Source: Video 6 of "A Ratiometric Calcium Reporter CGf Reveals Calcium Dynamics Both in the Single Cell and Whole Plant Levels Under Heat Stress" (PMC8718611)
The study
The authors express CGf in Arabidopsis thaliana and film cytosolic calcium in leaves and in growing pollen tubes under heat stress. CGf is mCherry fused to the calcium sensor GCaMP6f, driven by the UBQ10 promoter.

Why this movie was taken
It is an example of a pollen tube, germinated in vitro on agar under a coverslip, imaged before and during heating. Green is GCaMP6f, brighter when calcium rises; magenta is mCherry, a reference that does not depend on calcium. It is a single merged panel. A label in the first frame reads "SGC Oscillation Before Heat Stress"; SGC means steady growth calcium. The printed clock runs from 00:00 to 05:00, read here as min:s, with about one distinct frame per second. The described heat protocol is 22°C for 1 min, a ramp to 32°C over 1 min, then 32°C for 2 min; the exact heating times in this 5 min movie are not confirmed. No scale is given.

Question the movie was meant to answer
What, if anything, happens to the calcium signal in a pollen tube, and where, when the temperature is raised?

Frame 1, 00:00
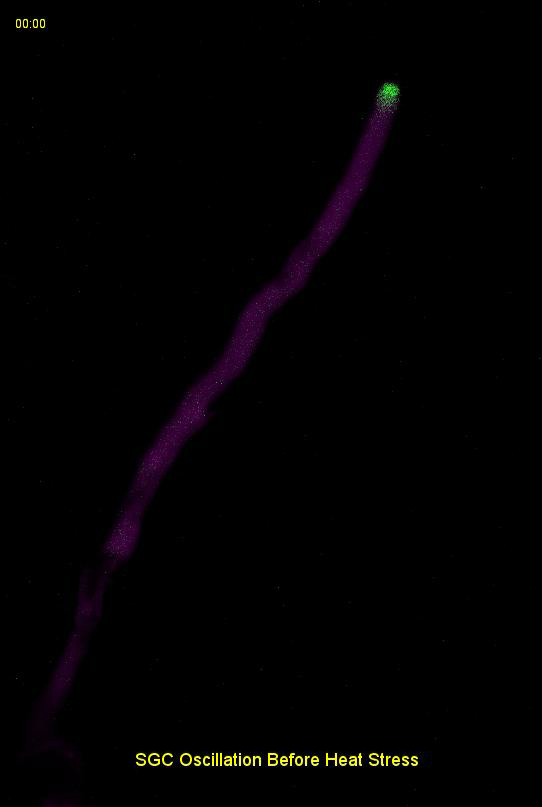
This pollen tube is a single cell that extends only at its apex, where vesicles deliver new membrane and wall material while actin-driven streaming supplies them from the shank. In pollen tubes generally, calcium enters through channels in the apical plasma membrane, and pumps and buffering behind the tip clear it, leaving a steep tip-focused gradient. That calcium feeds back on actin and secretion, and it often oscillates along with growth. Heat could disturb the channels, the pumps, the membrane or the growth machinery, so the experiment asks whether warming alters the tip signal, spreads calcium into the shank, or does neither.

Before heating, the cell holds high calcium at its apex: GCaMP6f is bright in the dome and falls off within about one tube width, while the shank gives only scattered weak signal. mCherry extends far down the tube, so the sensor is present there and the shank's dimness reflects low calcium, not missing reporter. Toward the grain, mCherry thins and breaks into faint strands, probably because vacuole fills the older tube and leaves little cytoplasm, though part of it may lie out of focus. The gradient suggests a polarised, growing tube, but one frame cannot show growth or oscillation.

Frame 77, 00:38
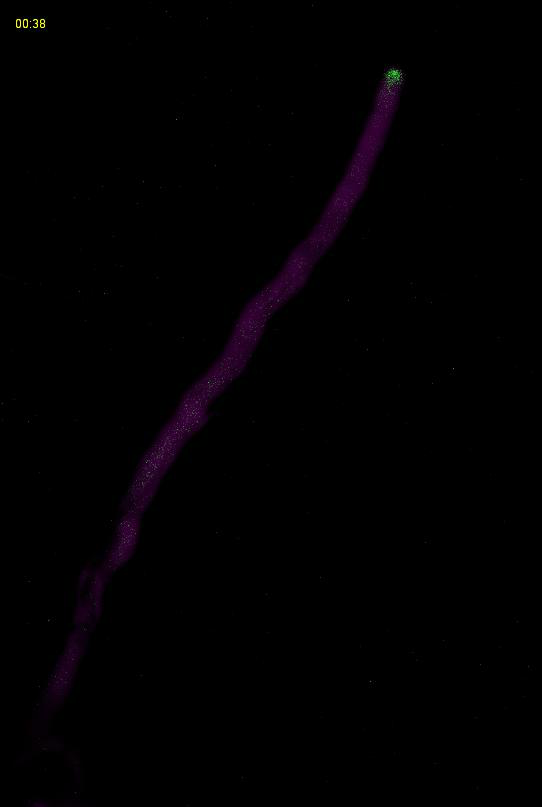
The tube is growing: its apex advances by about three-quarters of a tube width in 38 s at a nearly steady rate, while the bends along the shank stay in place, so new wall is being added only at the tip. The calcium gradient travels with the advancing dome but flickers in strength. Apical GCaMP6f dips near 00:06, peaks near 00:10 and stays high through the 20s; it is strong again at 00:36, then falls by more than half within 2 s, leaving a small, dim cap at 00:38. mCherry just behind the tip changes by only a few percent, so lost focus or reporter is an unlikely cause. Apical influx probably rises and falls against steady clearance. The fluctuations show no regular period and growth shows no matching pulses. That resembles steadily growing Arabidopsis tubes in other work, which keep high tip calcium with little or no detectable oscillation (PMC5853864).

No calcium wave runs back from the tip. The oldest part of the shank brightens slowly in GCaMP6f while its mCherry stays level, probably a mild local rise. Near the grain, the mCherry strands rearrange, probably as streaming reshapes cytoplasm around vacuole. Heating has not been announced, so the late dip need not be a heat response.

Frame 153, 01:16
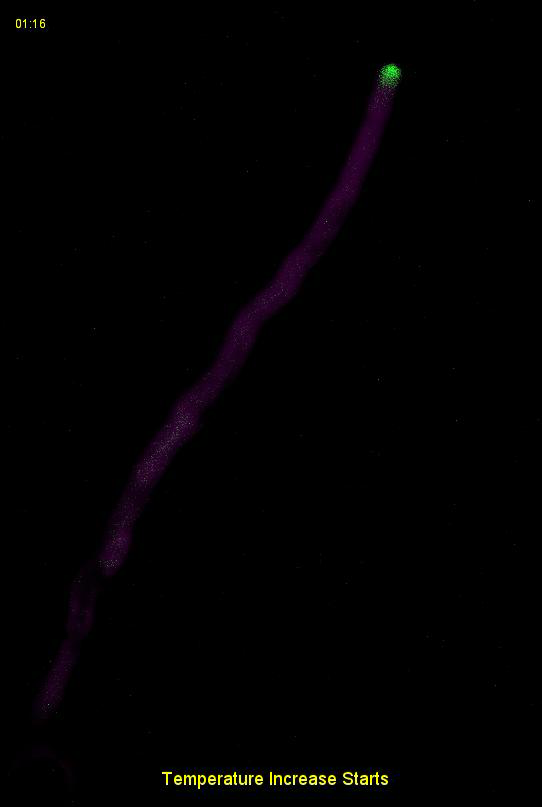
The tube keeps growing and keeps its tip-focused calcium gradient as heating begins. GCaMP6f in the dome falls by half at 00:42–00:43, is bright at 00:44, dims near 00:50, peaks at 01:00, weakens at 01:04, peaks again at 01:09 and is intermediate at 01:16. The heating label appears at 01:00, so this irregular flicker spans its onset, with no clear change yet attributable to warming.

The shank also makes local calcium rises. One patch, about seven tube widths behind the tip, switches on abruptly at 00:43, holds roughly its place for about 20 s while its intensity flickers, and is gone by 01:04. Another, about sixteen widths back, lasts only from 01:01 to 01:06. mCherry shows no matching rise, and the tube between the apex and each patch stays dim, so a wave from the tip is unlikely. Local influx or store release could explain them. The vegetative nucleus is another candidate for one of them, since its calcium fluctuates in growing Arabidopsis tubes (PMC7529407), but no marker identifies it here. The first patch precedes the label, so heat is not required. The older shank keeps its weak, diffuse signal.

The whole tube shifts from about 01:07, but measured against its own shank bends the apex gains about 0.6 of a tube width, so growth continues.

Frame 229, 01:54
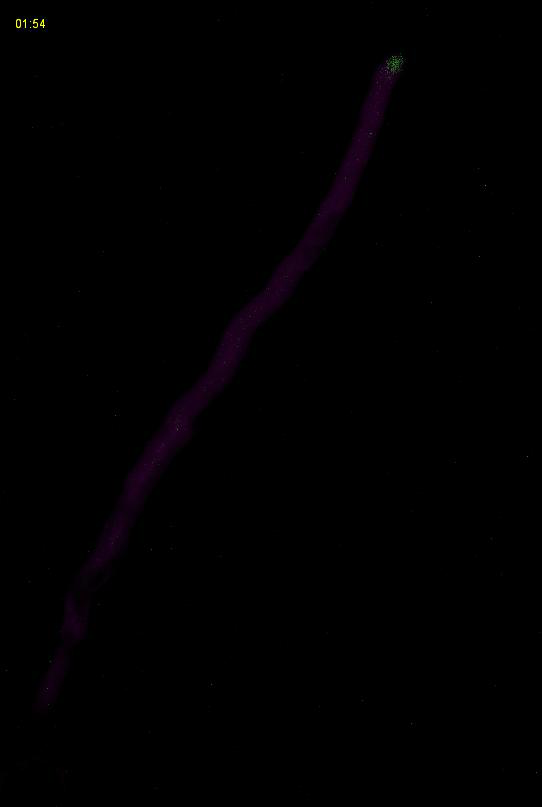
The tube loses strength in its apical calcium signal as warming presumably proceeds, and the course is a stuttering decline rather than a heat-driven surge. Apical GCaMP6f weakens from about 01:20 and its bright cap shortens. Until about 01:35 mCherry falls nearly in proportion, so a focus shift or a thermal effect on fluorescence explains much of that early loss. From about 01:39 GCaMP6f drops well ahead of mCherry: the cap flickers off and on every few seconds, is very weak at 01:48, is almost absent from 01:51 to 01:53 and partly returns at 01:54. Such rapid returns without any mCherry rise favour real collapses and recoveries of tip calcium, from failing influx, stronger clearance or both. These dips go much deeper than those before heating.

The older shank's weak GCaMP6f signal is strongest near 01:10–01:20 and fades to background by about 01:40, falling faster than mCherry does. No wave links it to the apex, and lost focus may add to the fall.

Growth does not slow during this decline. The apex moves ahead of the shank bends by about three-quarters of a tube width, if anything slightly faster between 01:18 and 01:50 than before, so the secretory machinery is still extending the wall while the gradient fails.

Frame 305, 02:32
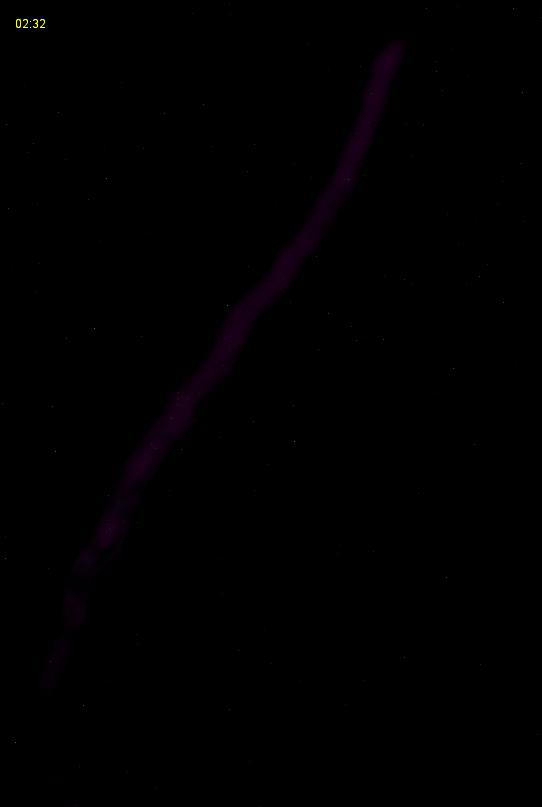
The tube loses its detectable tip-focused calcium gradient and stops growing, nearly at the same moment. Apical GCaMP6f makes one last flash at 01:55–01:56 and is gone by 01:58; in every second from then to 02:32 the dome is no brighter than the shank. Earlier dips recovered within seconds. mCherry still fills the apical cytoplasm, so loss of reporter or focus is an unlikely main cause. Sensor weakening by warmth is also unlikely, because a sister tube filmed under the same heating labels keeps flashing brightly at its tip at 32°C. Apical influx has probably fallen, or clearance now outpaces it, leaving calcium below the visible range. The label, seen from 02:01 to 02:25, marks 32°C and a "heat-triggered DC oscillation" ("DC" is not defined here), but no oscillation is visible.

The shank shows no compensating calcium rise, so calcium is not simply redistributing backward. The apex gains only about a tenth of a tube width over the 38 s, most of it in the first seconds, and the break in growth falls near 01:56. Extension and the gradient therefore end within a few seconds of each other, which fits calcium, secretion and growth being coupled but does not show which failed first. The timing fits a heat effect.

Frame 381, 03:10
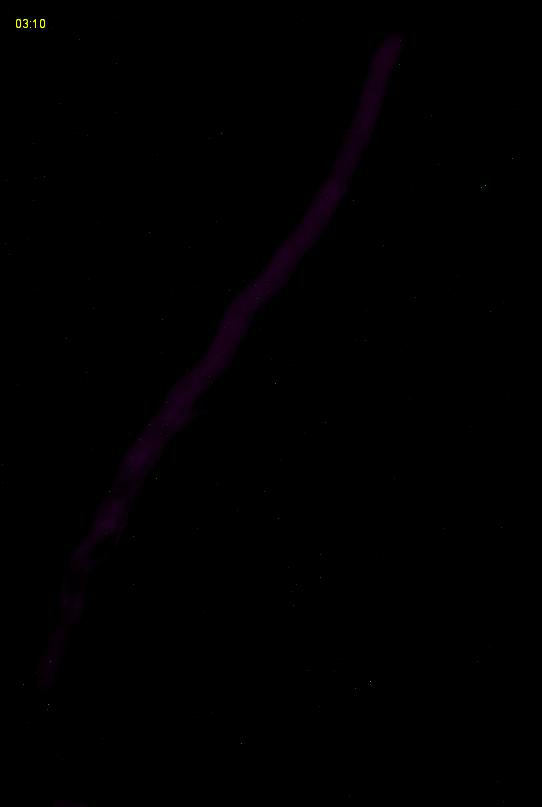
The tube remains without a detectable calcium gradient and without growth. Apical GCaMP6f is absent in every second from 02:32 to 03:10, extending the loss to about 70 s, far longer than any earlier dip. The apex shifts only as much as the shank bends do, so no new tip extension is measurable. Arabidopsis tubes that stop growing commonly show large, fast calcium spikes at the tip (PMC5853864), and a sister tube filmed under the same heating labels does so about every 13 s after it stops. This dome stays silent, so its arrest is of a quieter kind. Weak influx and stalled secretion could reinforce each other, but the frames cannot show which holds the tube in this state.

The cell has not burst: mCherry still fills the tube up to the dome, so the plasma membrane is holding its cytoplasm. In the front half of the shank, two dark spaces in the mCherry slide about two to three tube widths toward the apex, probably vacuole or organelle clusters being carried forward. Near the grain, mCherry patches rearrange into thin strands around other dark spaces. This movement argues against general arrest or death. The shank shows no sustained calcium rise.

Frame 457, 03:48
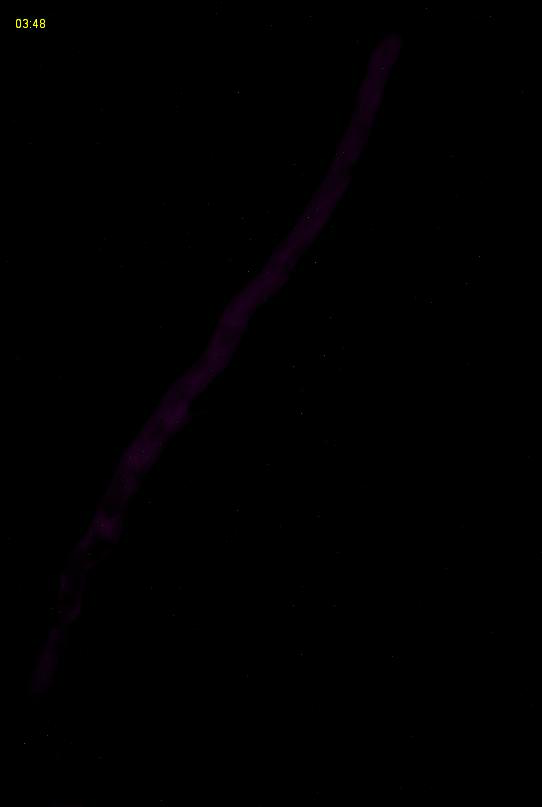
The tube stays in the same low-calcium, non-extending state, and growth arrest is now firm. The apex holds its position relative to the shank bends, with no measurable advance over 38 s, against about three-quarters of a tube width in the first such interval. GCaMP6f shows no apical cap in any second, so the loss has lasted about 110 s. Neither the dome nor the shank shows a calcium rise, so there is no sign of recovery or of a delayed surge. Under the described protocol the cell would still be at 32°C, so this does not test reversibility.

The cytoplasm is still mobile, though unevenly. The two dark spaces that had been sliding through the front shank settle about five and seven tube widths behind the apex. Farther back, another dark space starts forward and covers nearly two tube widths by 03:48. In the mid-shank, mCherry opens around small dark spaces by 03:16–03:22, closes up, then opens again by 03:42–03:48, probably as vacuole or organelles move through. One dense patch nearer the grain stays put while the gap on its tipward side widens, so streaming may be uneven. mCherry still reaches the apex, which argues against bursting.

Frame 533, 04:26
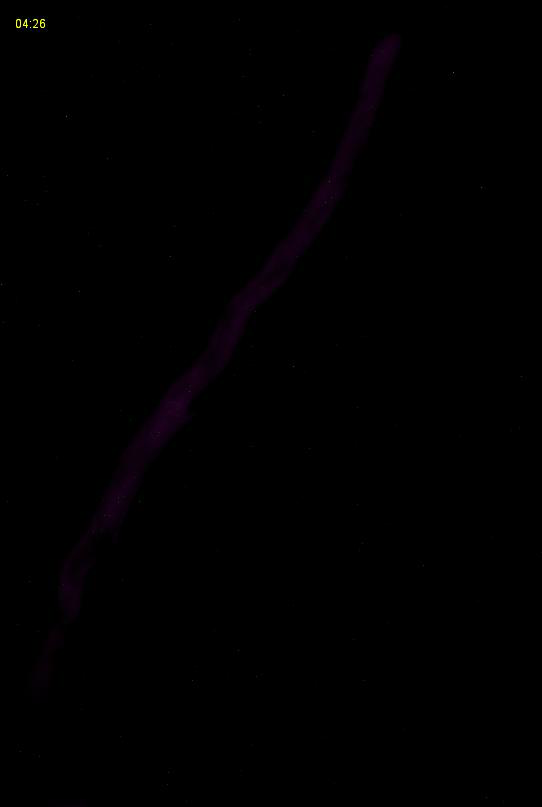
The tube stays in its low-calcium state, with no sign of recovery. Its apex does not advance measurably relative to the shank bends, and GCaMP6f shows no apical cap in any second, so the loss has now lasted nearly 150 s. The shank shows no calcium rise either. By the described protocol, the 32°C hold would end near 04:00, but the temperature after that is unknown. The continued absence could therefore mean ongoing heat or slow recovery of influx and growth.

The cytoplasm keeps reorganising. In the mid-shank, mCherry fills in by 04:00–04:07 as the dark space there moves on toward the apex, reaching about fifteen tube widths behind the tip by 04:15. The dense patch nearer the grain, which had seemed fixed, blends into its surroundings by 04:20, while a broader mass gathers just behind it where only thin strands lay. Cytoplasm is probably moving around vacuole, so the patch was only slow to move. Growth arrest does not therefore mean general cytoplasmic arrest, and mCherry retained up to the dome still argues against bursting.

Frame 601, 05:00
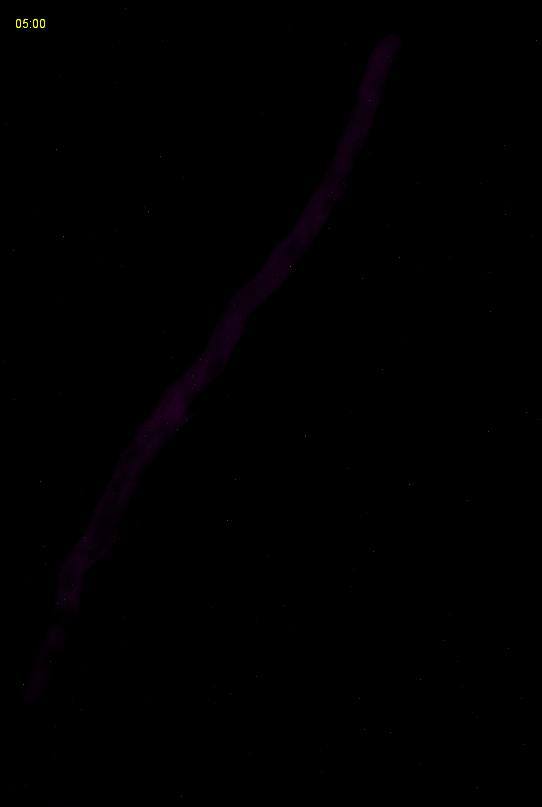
The tube ends the movie still without a detectable calcium gradient and without measurable growth. The apex holds its position relative to the shank bends, and GCaMP6f shows no apical cap in any second, so the loss has now lasted about 180 s. No shank calcium rise appears either.

The cytoplasm still moves. The broad mCherry mass in the older shank thins at its grainward end by 04:38–04:43, while the neighbouring stretch that held only strands at 04:26 fills in. By 05:00 a compact patch remains nearer the tip. Cytoplasm is probably still being carried around vacuole, so the cell appears alive, and mCherry reaching the dome shows no sign of bursting.

Overall, this tube's clearest change after the heating label is a stuttering loss of apical calcium, complete by 01:58, with growth holding its pace until about 01:56 and then stopping, rather than a surge or a wave into the shank. Reduced apical influx is a plausible cause, but stronger clearance would look the same. A sister tube filmed under the same labels also stops growing yet keeps spiking at its tip, so arrest fits heating in both, while silence of the dome is only one of the outcomes. Without a matched unheated control, spontaneous arrest is not excluded, and recovery is never seen.

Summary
A pollen tube grows by secretion at its apex, where calcium influx balanced by clearance normally keeps a steep gradient that helps organise actin and vesicle fusion. This tube held high GCaMP6f signal in the dome through the first 80 s. The signal flickered without a regular period, with brief dips such as those at 00:06, 00:38, 00:42, 00:50 and 01:04, while the apex advanced steadily by about one tube width per minute. The heating label appeared at 01:00 without an immediate change. Apical signal weakened from about 01:20, at first with a parallel loss of mCherry and then, from about 01:39, far more than mCherry. The cap flickered off and on, was almost absent at 01:51–01:53, flashed last at 01:55–01:56 and was absent in every second from 01:58 to 05:00. Growth kept its pace, perhaps slightly faster, until about 01:56 and then stopped. Cytoplasm kept moving around probable vacuole, and mCherry remained inside the tube up to the dome, so the cell did not burst. A plausible account is that apical influx failed, or clearance overtook it, and secretion-driven growth stopped with it.

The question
The movie answers partly. About a minute after the heating label, this tube loses its apical calcium signal and stops growing, and the shank shows no surge or wave. The frame at 01:16 shows the gradient persisting early in warming; 01:39 to 01:58 show its stuttering loss, and 02:32, 03:48 and 05:00 show its continued absence. The "DC oscillation" named in the label is not visible as an oscillation. mCherry also fades to about a third of its starting level, so focus drift, bleaching or thermal effects may exaggerate the loss, and low residual calcium could go undetected. However, GCaMP6f relative to mCherry fell more than thirty-fold. In a sister tube with the same heating labels and similar fading, growth also stops by about 01:45, but the tip keeps flashing about every 13 s. Heat does not therefore simply blind the sensor, nor does it always silence the tip. Without a matched unheated control, and with the actual temperature unconfirmed, heat remains the likely rather than proven cause.

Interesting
1. The tube arrests silently. Growth breaks at about 01:56 and the cap is gone by 01:58, and no spike follows. Other work finds large calcium spikes in arrested Arabidopsis tubes (PMC5853864), and the sister tube spikes here. A quiet arrest is also known: RALF4 peptide nearly abolishes the tip gradient as growth stops (PMC11591785). Confidence is high for the near-coincidence, low for cause. Many tubes, an unheated control and cooling back to 22°C would show what decides between silence and spiking.

2. Cytoplasm moves after growth stops. Between about 02:30 and 04:15, dark spaces in the mCherry slide several tube widths toward the apex, and patches rearrange until 05:00, suggesting that the failure lies mainly in apical influx or secretion. Confidence is moderate for movement, low for cause. Imaging F-actin, vacuole membrane and secretory vesicles during heating would separate these processes.

3. The shank makes isolated calcium rises. One patch, about seven tube widths behind the tip, lasts from 00:43 to 01:03 and begins before the heating label; another, about sixteen widths back, lasts from 01:01 to 01:06. Neither has a matching mCherry rise or visible link to the apex. They could reflect local influx, store release or calcium in the vegetative nucleus, which fluctuates in growing tubes (PMC7529407). Confidence is high that they occur, low for the source. A nuclear marker, organelle calcium sensors and channel blockers could identify it.

